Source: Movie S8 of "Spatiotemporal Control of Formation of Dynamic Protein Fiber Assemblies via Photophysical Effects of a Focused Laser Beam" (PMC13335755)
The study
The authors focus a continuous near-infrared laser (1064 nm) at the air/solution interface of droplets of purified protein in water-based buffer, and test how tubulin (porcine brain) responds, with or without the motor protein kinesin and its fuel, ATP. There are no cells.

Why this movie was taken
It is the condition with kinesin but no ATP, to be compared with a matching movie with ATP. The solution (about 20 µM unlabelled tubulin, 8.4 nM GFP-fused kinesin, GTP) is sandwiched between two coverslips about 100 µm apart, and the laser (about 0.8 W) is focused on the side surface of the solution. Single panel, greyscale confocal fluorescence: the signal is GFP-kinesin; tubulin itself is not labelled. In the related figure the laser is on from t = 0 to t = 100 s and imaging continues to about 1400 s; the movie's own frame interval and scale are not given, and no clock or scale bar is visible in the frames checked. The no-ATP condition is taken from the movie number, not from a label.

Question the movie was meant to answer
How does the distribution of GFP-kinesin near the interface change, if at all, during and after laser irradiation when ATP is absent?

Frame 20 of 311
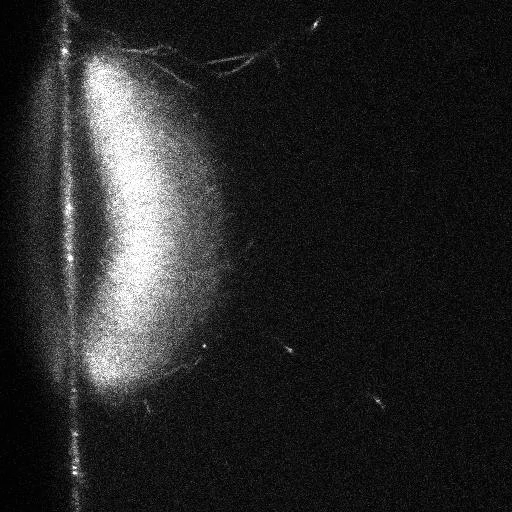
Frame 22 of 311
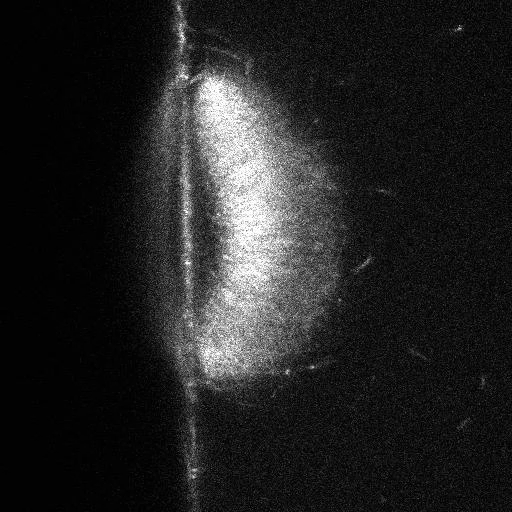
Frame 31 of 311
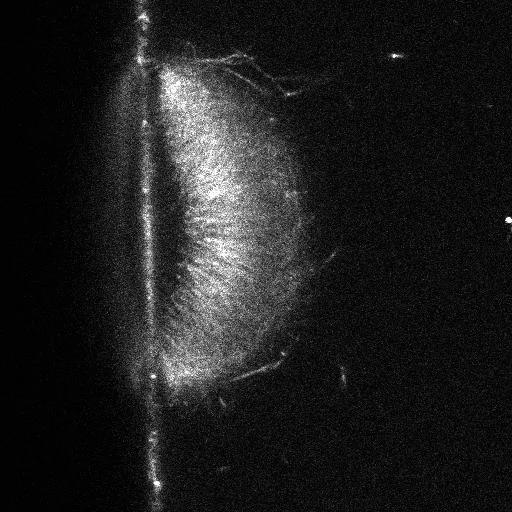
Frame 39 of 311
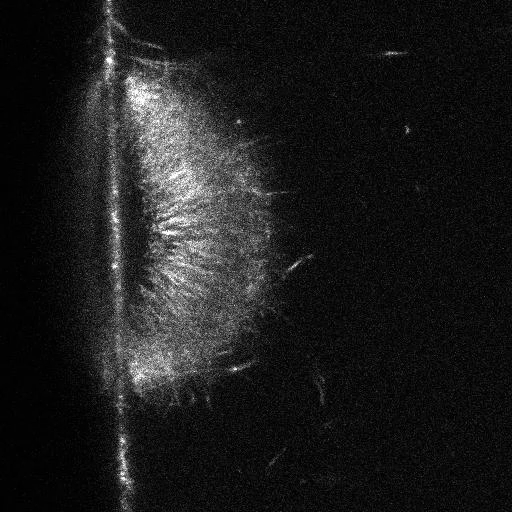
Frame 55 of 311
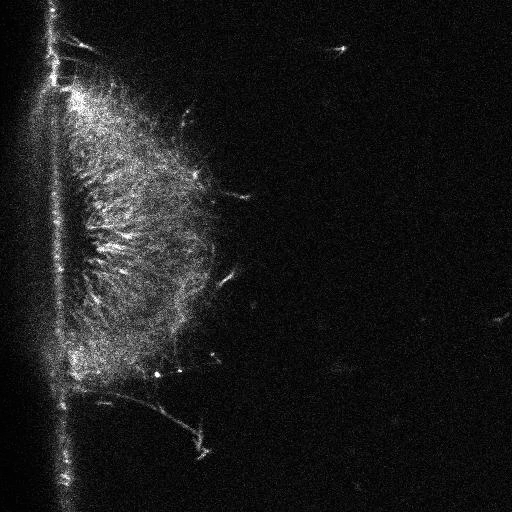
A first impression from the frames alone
A diffuse kinesin pool fades while filaments and the surface line stay bright. Seen: at frame 20 the core is saturated and far brighter than the line; by 48-66 the core is a dim mesh, while strands, the edge spot and the line above the body remain bright. Uniform bleaching should dim these together, so the fall looks selective, though section changes and saturation limit this. Inference: the early body could have two components, a dense unpolymerised or loosely held protein phase and a filament scaffold. The first may dissolve, convert into microtubules or hand its kinesin to bundles. This is an alternative or complement to lateral bundling.

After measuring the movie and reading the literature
Smooth kinesin glow fades, fibre contrast stays
In the one no-ATP movie of this kind, the smooth glow of fluorescent kinesin between fibres in the core drops by about half in a single optical section and then levels off, while the outer rim, the contrast of the fibres and most of the surface line are kept; where the lost signal goes is untested.

Without ATP, the laser gathers GFP-kinesin and tubulin into a half-disc body against the air surface. The first reader proposed that a diffuse part of it fades while fibres and the surface line stay bright. In this movie, one body, the selective fade is there; its cause is untested, because z-stacks, a bleaching control and a tubulin label are missing.

After alignment to the surface line, the core falls from 149 grey levels at frame 26 to 91 at frame 67, while the rim hardly moves (75 to 71). Gaps between strands halve (132 to 67), but the height of strands above their gaps is kept (41 to 46); simulated uniform dimming would have cut it to 22. What disappears is smooth. Strand tops themselves dim to 0.65, and the line beside the body dims too, although the line above and below it brightens.

A gain change is unlikely, since the noise-to-signal relation is constant. Clipping affects frame 20 but the fade continues without it. Bleaching alone should dim rim and core alike and should not stop, yet the core levels off near frame 75. Two rivals survive. Solution brightness falls to 0.70, close to the core's 0.62, so bleaching with bundling and resupply is possible. Focus jumps, and rim and line respond to it. Approximately matched planes keep the loss (frames 23 and 70: core 187 to 86, rim 69 to 69), but those matches are only moderate, so swelling or movement out of plane remains possible.

Of four other movies, one partly agrees: with ATP, between-strand signal falls and contrast rises, though clipping is heavy and fibres leave. A scanned no-ATP movie counts against selectivity: the body fades around laser-off together with the solution, without visible fibres surviving. Two cannot test it.

My best reading, slightly better than even, is that the formerly heated and trapped core held dense material that was lost or dispersed, leaving the scaffold. Whether it was unpolymerised protein or unresolved microtubules cannot be told. Transfer of kinesin to bundles is not supported as the main fate: contrast is flat after frame 35 while in-plane signal falls 44%.

The paper says shape and size are almost unchanged and plots no intensity. It reports dissociation after shut-off for dilute tubulin. Radial arrays that melt on cooling and condensates that dissolve as asters grow are known. What remains new is modest: the selective fall in this body.

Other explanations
1. Section change, swelling or movement of the dense band out of plane: about 22%. For: focus steps at 22-25, 70-72, 106; rim and line respond to them; the paper describes release, elastic deformation and focus shift in the top geometry. Against: frames 20, 22, 23 and 24, spanning three early planes, all have bright cores (183-193), and approximate plane pairs keep the loss. Volume not measured.
2. Bleaching plus lateral bundling, with rim and line resupplied: about 16%. For: bulk 0.70 is near core 0.62, contrast rises. Against: flat excess after frame 35 and a plateau while imaging continues. Bulk contains body haze, so it is no clean control.
3. Uniform bleaching alone: about 4%. Against: rim 0.95, excess 1.13, line above and below rising; oxygen scavenger in the buffer.
4. Gain or display change: about 3%. Against: constant variance/mean.
Clipping only hides the starting height. Within the preferred class, depolymerisation on cooling is the ordinary option and a dissolving dense phase the novel one.

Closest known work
Nearest: PMC13335755 (source, opened): same system; dissociation after laser-off for 0.2 µM tubulin, amorphous-like matter in TEM. What is left as new: a measured, selective fall of smooth kinesin signal in a 20 µM body described as unchanged in shape and size.
PMC7147791 (opened, passages): radial microtubule spherulites vanish within 5 min of cooling and return on heating. Differs: 180 µM, evaporation, 0 °C, whole pattern lost, no kinesin.
PMC10367440 (opened, passages): MAP65 condensates nucleate asters, which return MAP65 to solution. Differs: phase-separating crosslinker, no laser, no kinesin.
PMC11871339 (abstract only): says laser-induced phase-separated droplets usually diminish after the laser stops; dextran/PEG/DNA.
PMC6959270 (abstract only): TPX2-tubulin co-condensate nucleates microtubules; no laser.

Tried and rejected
Whole-image registration followed the fading body, so I aligned on the surface line; a first registration call failed on a library argument. Thresholded area was not used as proof because it changes with brightness and focus. Exponential fits of frames 25-69 gave inconsistent constants (core 32, middle 15, gaps 18 frames), so no rate is claimed. Bulk as a bleaching control was rejected because it contains body haze. Air-side halo in pair 23/70 also halves (59 to 29), so out-of-plane haze may be part of the loss. Figure files were unavailable for automatic matching. Profile code in a check stopped on missing values and was rerun in a check. Literature: open titles and abstracts only.

